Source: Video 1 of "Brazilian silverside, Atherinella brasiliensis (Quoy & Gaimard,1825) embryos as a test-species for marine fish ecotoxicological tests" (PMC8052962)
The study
The authors keep a South American euryhaline fish in the laboratory, collect naturally spawned eggs, describe development from the one-cell stage to hatching, and test embryos at different salinities and temperatures and with two reference toxicants, SDS and zinc.

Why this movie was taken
It belongs to the basic description of normal development and covers the cleavage period. It shows a single egg in one panel, apparently in transmitted light, with no fluorescent marker or toxicant mentioned. The eggs are transparent and contain oil droplets. The chorion carries long sticky filaments, which the authors cut off with microscissors for a clearer view. The development series was described at 25 ± 1 °C; still images were taken on a Leica M205FA stereomicroscope, but the set-up for this movie is not stated. No clock or scale bar is visible in the frames supplied, and the frame interval is not given.

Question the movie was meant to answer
What do the cells and the oil droplets of the egg look like during the cleavage period, where are they, and do they change over time?

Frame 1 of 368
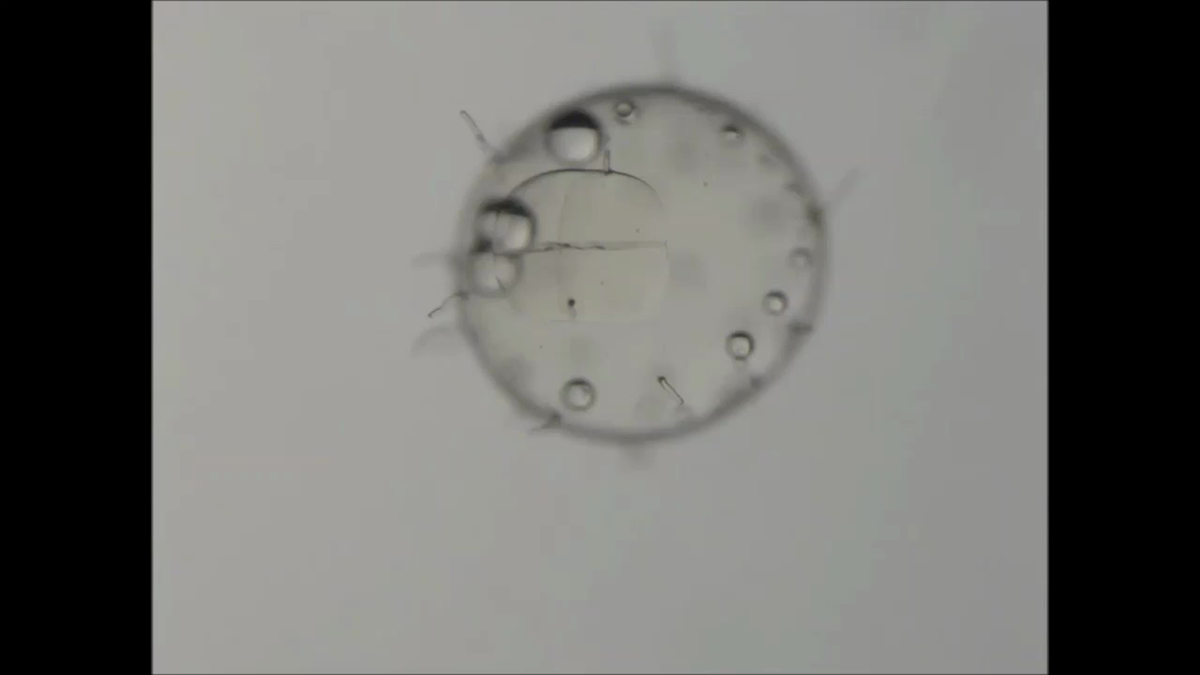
This is a single silverside egg in early cleavage, with its blastodisc already divided into at least two blastomeres and probably four. A sharp furrow runs across the cap, and a fainter line crosses it at roughly a right angle. The cap lies within the egg outline, so we are looking down on the animal pole or obliquely at it, and large oil droplets cover one edge, leaving the cell count uncertain.

As in other teleosts, cleavage should be meroblastic: spindles and actomyosin furrows partition the cytoplasmic cap, while the yolk stays undivided as a food store. Early divisions are typically rapid, nearly synchronous and without growth, running on maternal supplies. The oil droplets are lipid reserves, visible because they refract light strongly. Here they are separate, unequal in size and spread mostly around the periphery, with the three largest clustered beside the cap. In medaka, droplets move to the vegetal pole before the first mitosis (PMC10834446). If this cap has four cells, that schedule is probably not followed here, because droplets still lie beside it and are scattered around the egg.

The chorion encloses everything, and the short projections on it are probably stubs of the trimmed attachment filaments. With no toxicant mentioned, the movie tests whether cells and droplets change shape, number or position during normal cleavage.

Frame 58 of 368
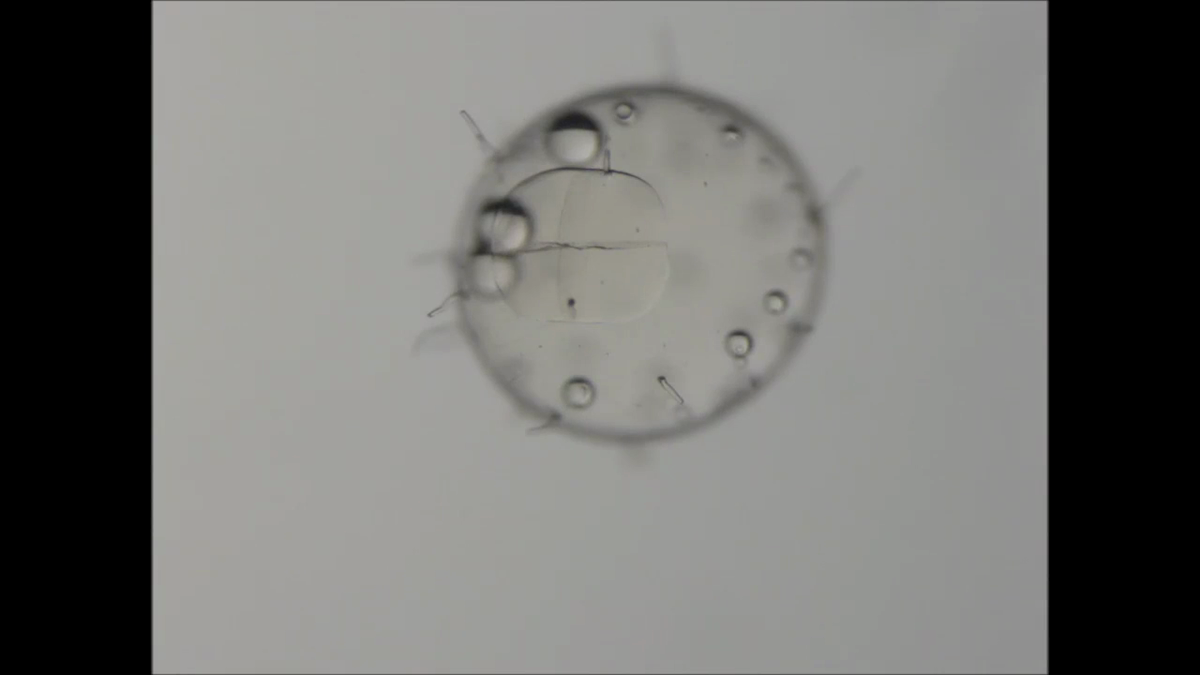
The embryo stays at the same cleavage stage over this interval, with no new furrow and no blastomere splitting. The four-cell reading is now better supported: the fainter boundary can be followed on both sides of the main furrow, dividing each half of the cap, although the oil droplets still hide its outer end.

The blastomere margins away from those droplets look slightly clearer and perhaps rounder. Rounding would fit cortical actomyosin tension late in a division or as the next mitosis approaches, but the change is slight and sharper image detail could explain it. The cells may be between cytokineses, when nuclei re-form, copy their DNA and build new spindles, none of which is visible here.

The large oil droplets keep their number and sizes, with no fusion, but they are not quite still. The two beside the cap each move by about 4% of their width, while the filament stubs on the chorion hold their places. The drift is therefore inside the egg, from slow cytoplasmic flow, pressure from the cells or buoyancy. Without a frame interval its real speed cannot be given.

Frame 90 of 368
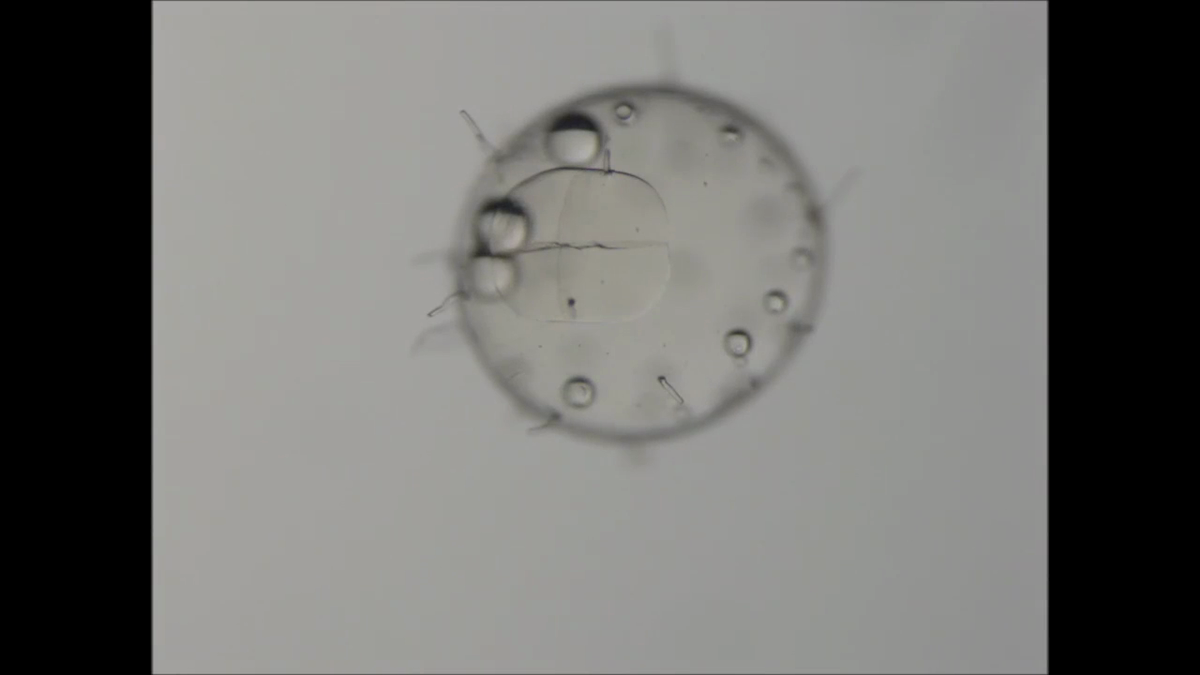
The embryo is still in the same pause between divisions: no blastomere gains a new furrow, and the two crossing boundaries stay where they were. The cap margin beside the lower of the two adjoining droplets can now be followed as a more continuous curve, which weakly supports the slight rounding suggested earlier. A small gain in cortical tension could do this, but so could a slight change in what is hidden or in focus.

The main furrow keeps its irregular, folded middle stretch. These folds are probably slack membrane where neighbouring blastomeres meet; in other fish and frog embryos, furrows are supplied with new membrane by vesicle fusion, though nothing here shows that process.

The two adjoining droplets may have edged slightly outward while the filament stubs held still, hinting at movement inside the egg rather than of the whole egg. The shift is barely measurable, and no droplets fuse or break up.

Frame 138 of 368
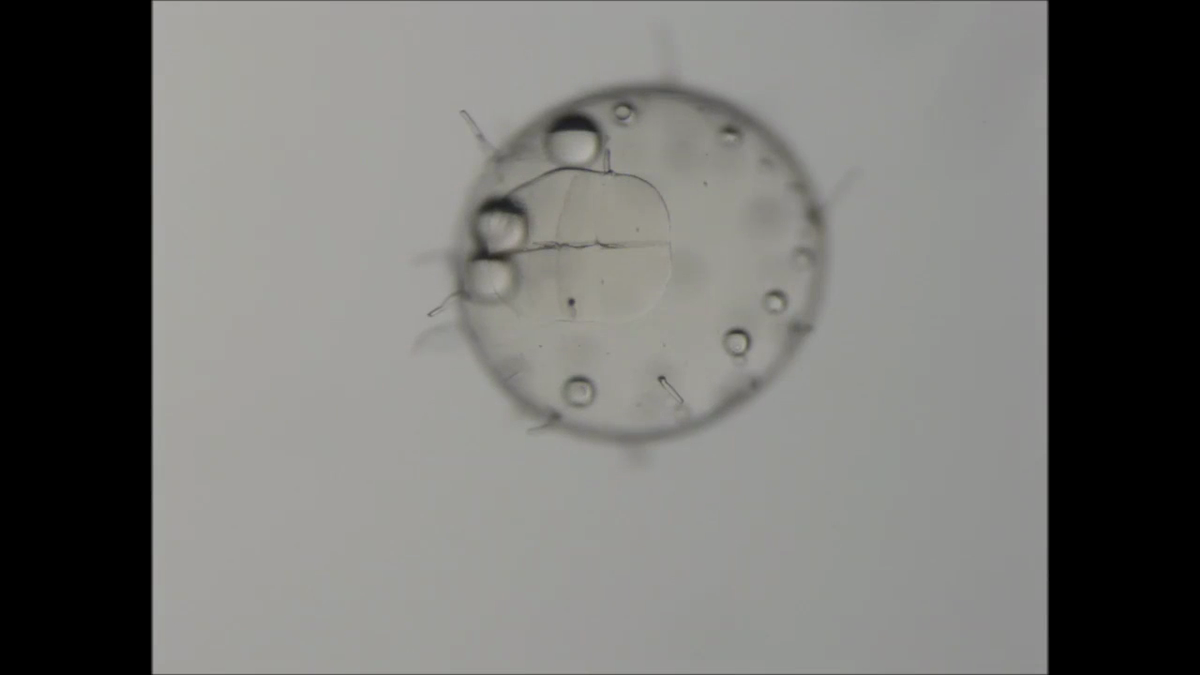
The embryo begins its next cleavage, and the first signs are at the cap margin. In the upper half the smooth dome sinks at two places, one on each side of the faint cross-boundary: beside the filament stub on the outer side, and on the slope leading to the oil droplets on the inner side. Each dip is slight, about 2% of the cap's breadth, and forms gradually while the margin between them holds its height. A short spur also rises from the main furrow opposite the outer dip, and a very faint line begins to link the two. One dip in each upper cell is what a pair of new furrows would give, probably drawn in by cortical actomyosin, though neither actin nor spindles can be seen.

Closer to the droplets the main furrow gains an extra short line beside its folded stretch. The two apposed membranes are probably folding or parting slightly there; this is not a new cleavage plane.

The two adjoining droplets now part about twice as fast as before, mainly through movement of the lower one, while the stub beside it stays put. The movement is therefore inside the egg. Its timing fits a push from the innermost blastomeres as they change shape for division, but slow cytoplasmic flow could also carry the droplets. None of the large droplets fuse.

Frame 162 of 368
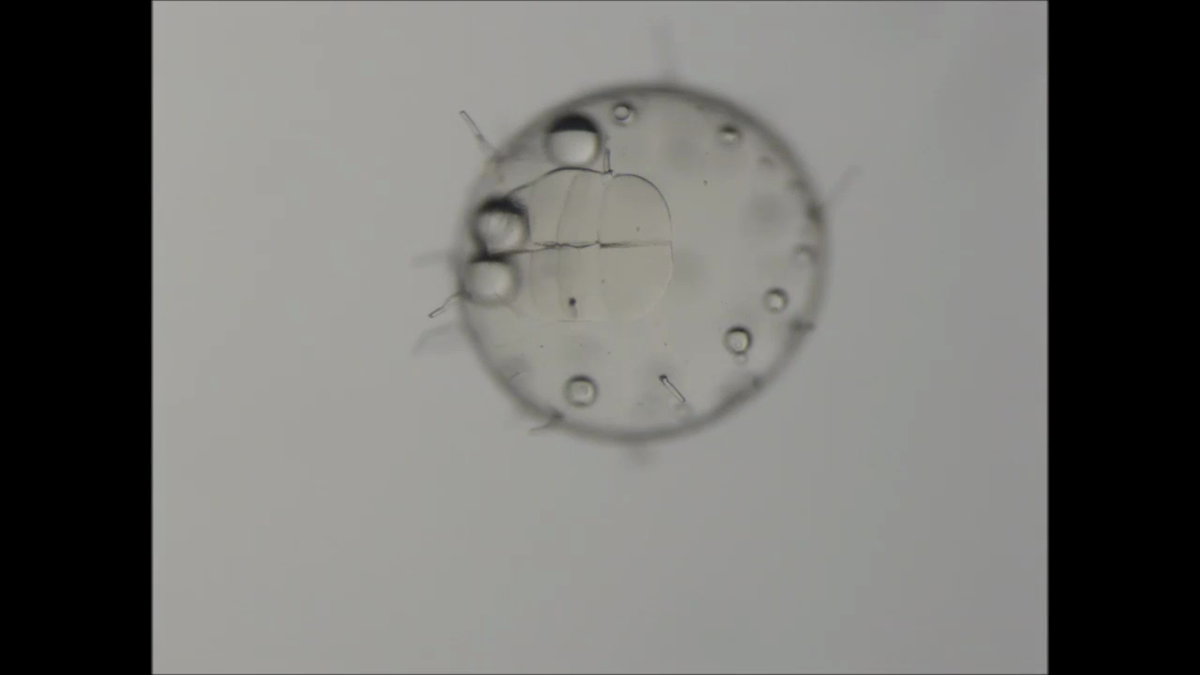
The embryo continues into its next cleavage, probably the step from four cells to eight. A new furrow now crosses the upper half of the cap, from a notch in the margin beside the filament stub to the kink in the main furrow. It strengthens gradually, runs roughly parallel to the faint cross-boundary and can be traced into the lower half. A fainter boundary near the oil droplets, clearest in the lower half, is probably its counterpart on the far side and becomes traceable at about the same time, near frame 150. This fits the two-by-four array seen in medaka at eight cells (PMC3131289), which arises when spindles align at right angles to the previous ones. A contracting actomyosin band probably draws each furrow in, though neither spindles nor actin are visible.

The main furrow also darkens toward the outer margin, as if neighbouring cells are rounding against it.

The whole egg turns by about half a degree near frame 141, shifting the stubs and cells together. Measured against the stubs, the two adjoining oil droplets still move apart, though more slowly than while the margin was first dipping. The large droplets stay separate.

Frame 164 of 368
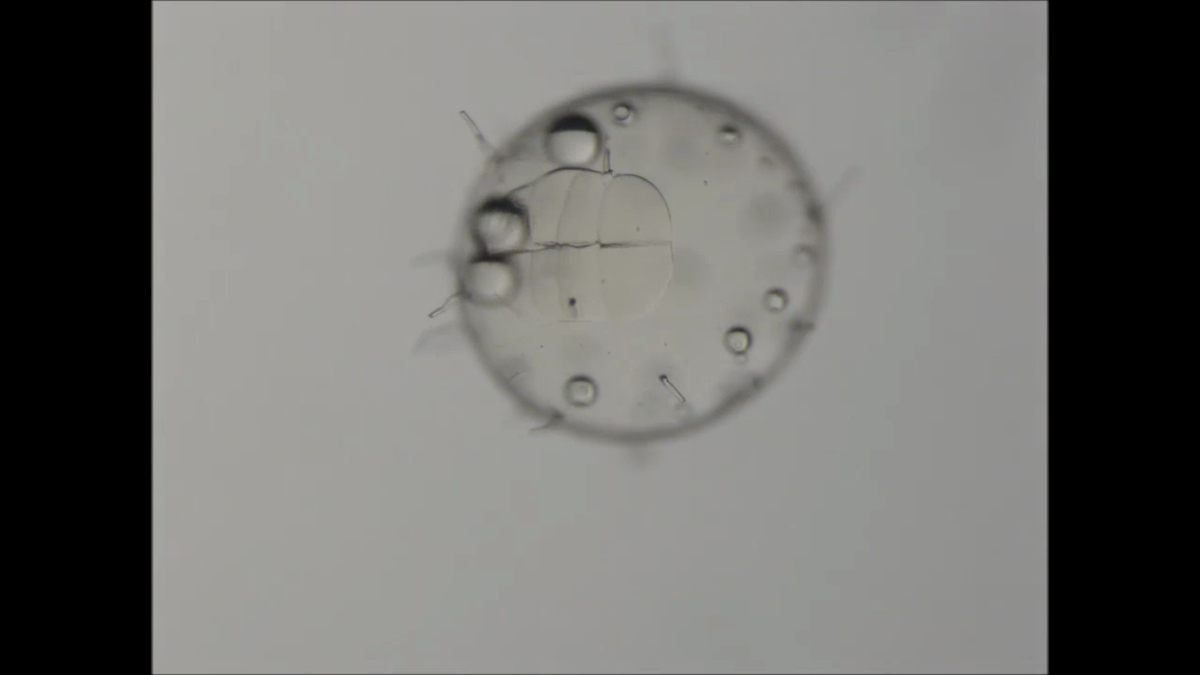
The embryo does not visibly advance over these two frames: the new furrow still runs from the notch in the cap margin to the main furrow, and the fainter boundary nearer the oil droplets is no clearer or longer. Two frames are a small step compared with the gradual strengthening seen earlier, so this does not mean that cleavage has stalled. Both boundaries persist in the same places, which makes a passing flicker less likely and modestly supports the four-to-eight-cell reading, although the counterpart remains hard to follow near the droplets.

The actomyosin bands that probably draw the furrows inward may still be contracting, but any ingression is too small to detect here. The folded stretch of the main furrow also keeps its shape, so the apposed membranes show no further parting.

The large oil droplets stay separate and in place, as do the nearby filament stubs, so there is no new evidence of flow inside the egg.

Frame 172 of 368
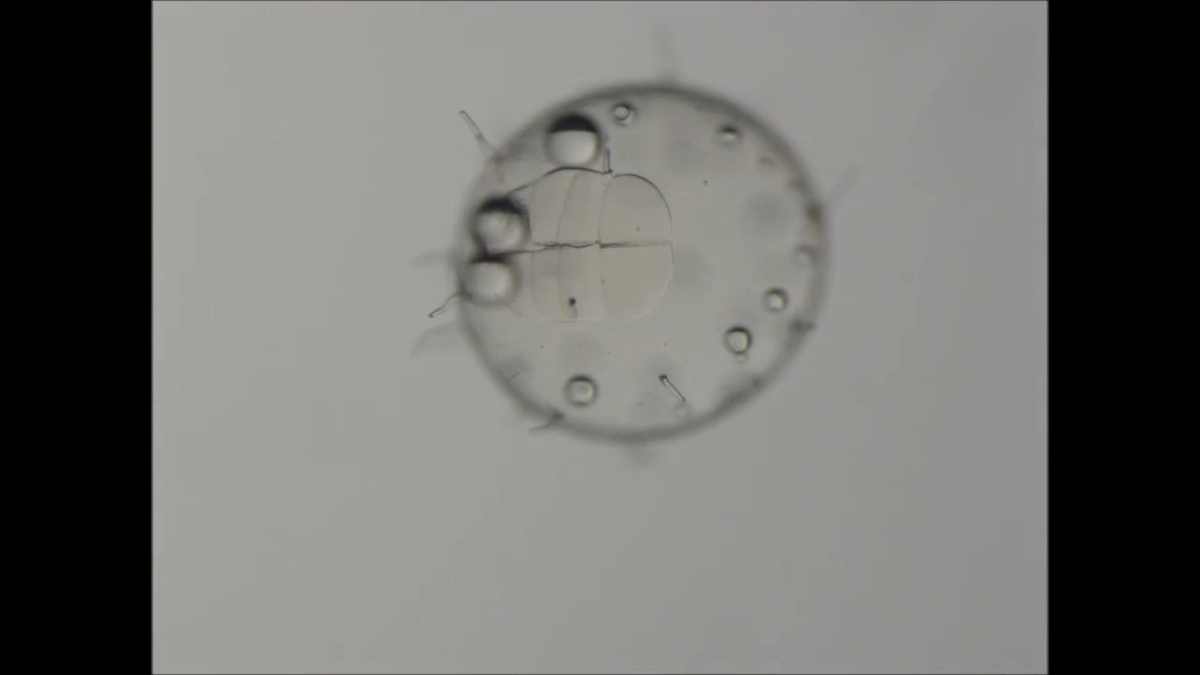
The embryo is still cleaving, and the furrow on the outer side of the cap advances slightly. The outermost blastomere of the upper half now has a rounder shoulder beside the notch, and its boundary with the neighbouring cell bows a little more as it runs to the main furrow. This fits continued ingression, with cortical tension rounding the daughter cell as the furrow probably tightens, though the change is small. The older cross-boundary between the two upper cells also reads a little more clearly, as would be expected if both cells bulge against it.

The probable counterpart furrow near the oil droplets is marginally clearer on both sides of the main furrow. That modestly supports near-synchronous division toward eight cells, but the droplets still hide too much for a firm count, and a slight focus change could add contrast.

The main furrow keeps its folded stretch. The large droplets neither move nor fuse, so this cleavage step proceeds without visibly rearranging the lipid stores.

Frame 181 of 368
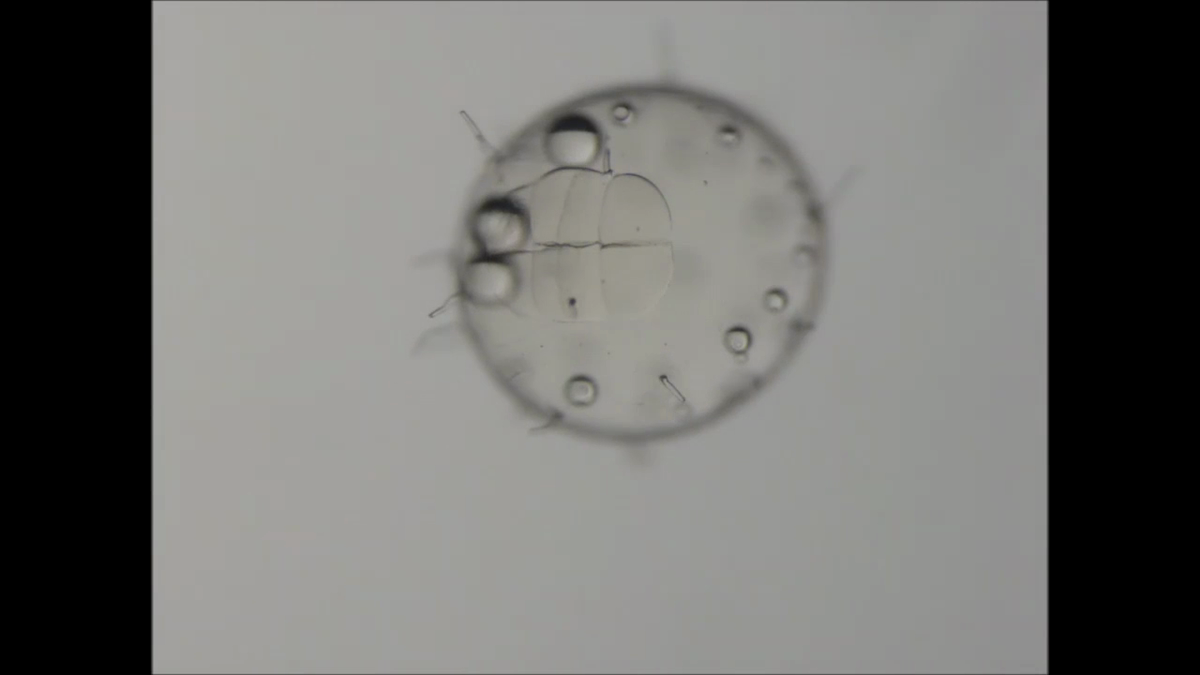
The embryo continues its probable four-to-eight-cell cleavage, and the new furrows deepen together in both halves of the cap. The outer furrow strengthens at a similar pace above and below the main furrow. The lower outermost blastomere gains a clearer edge there, which curves away at the cap margin. The counterpart boundary beside the oil droplets also reads more distinctly, bending at its lower end where it looked nearly straight before. Two rounding corners on opposite sides of the older cross-boundary fit daughter cells being drawn apart by cortical tension as their furrows ingress, and they strengthen the two-by-four reading. Part of the gain beside the droplets comes in the last frame, when the whole field brightens and the older boundary sharpens too, so that part may be imaging.

The folded stretch of the main furrow barely changes, and the droplets still hide the innermost cells. The large oil droplets keep their number, and any shift over so few frames is far below their own width.

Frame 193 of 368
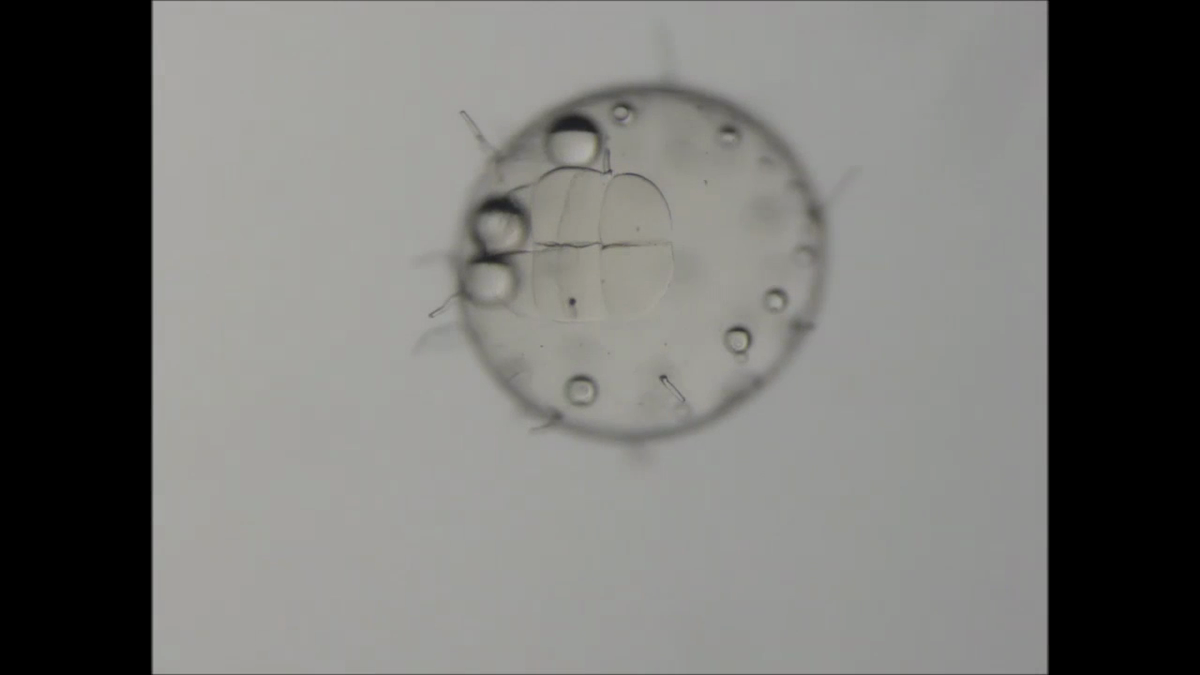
The embryo continues the same cleavage, and its furrows approach their full contrast. The inner furrow beside the oil droplets sharpens from a soft shade into a thin, nearly straight line on both sides of the main furrow, and the outer furrow strengthens with it. The nearby droplets and filament stub look no sharper, so a general focus change is a less likely cause, although the field has just brightened. The furrow membranes are probably deepening and standing more upright between daughter cells, which would refract light more strongly.

With the older cross-boundary between this furrow and the outer one, the cap now fits two rows of four blastomeres better. The inner furrow has caught up with the outer one, and the two became traceable at nearly the same time. This fits near-synchronous division, as in medaka, where anaphase is well synchronised until the 16-cell stage (PMC10834446). Droplets still cover the innermost cells, leaving the eight-cell count probable.

The lower cap margin beside the droplets also gains definition, as expected if those cells are rounding up. The large droplets hardly move and do not fuse.

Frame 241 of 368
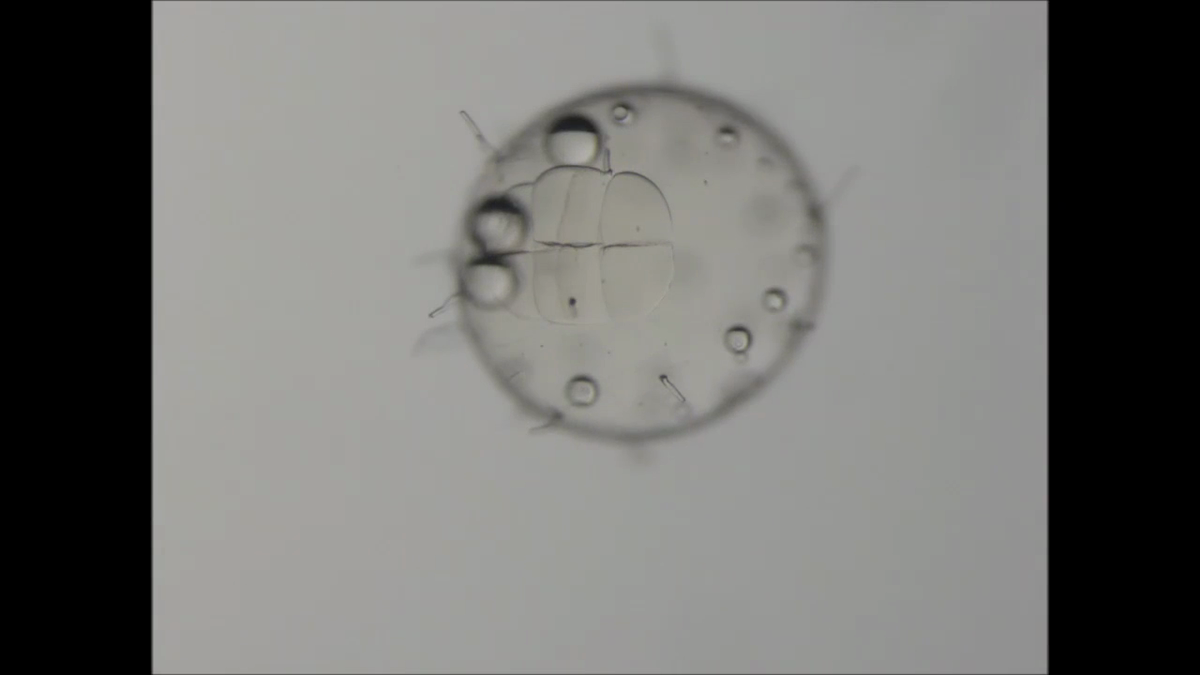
The embryo finishes drawing in this set of furrows: they gain no further contrast after about frame 210, and the daughter cells round up. The clearest new feature is beside the oil droplets. In the upper half the innermost cell now bulges as its own arc above the upper adjoining droplet, leaving a second notch in the cap margin where the inner furrow ends. In the lower half that furrow, which used to fade out as a nearly straight line, curves smoothly into the cap margin, and a separate faint arc of the innermost cell emerges below the lower droplet. Cortical actomyosin tension probably rounds each daughter. Each of the eight cells now shows some free edge, so the two-by-four reading is well supported, although the droplets still cover most of the innermost pair.

The folded stretch of the main furrow becomes slightly smoother, perhaps because the bulging cells take up slack membrane. A fine short line runs from it into the lower half beside the older cross-boundary; it is probably a membrane fold or the deeper edge of a slanting cell boundary, because it lies too close to that boundary to be a new cleavage.

The two adjoining droplets shift very slightly while the nearby stub stays put, consistent with a gentle push or slow flow. The large droplets do not fuse.

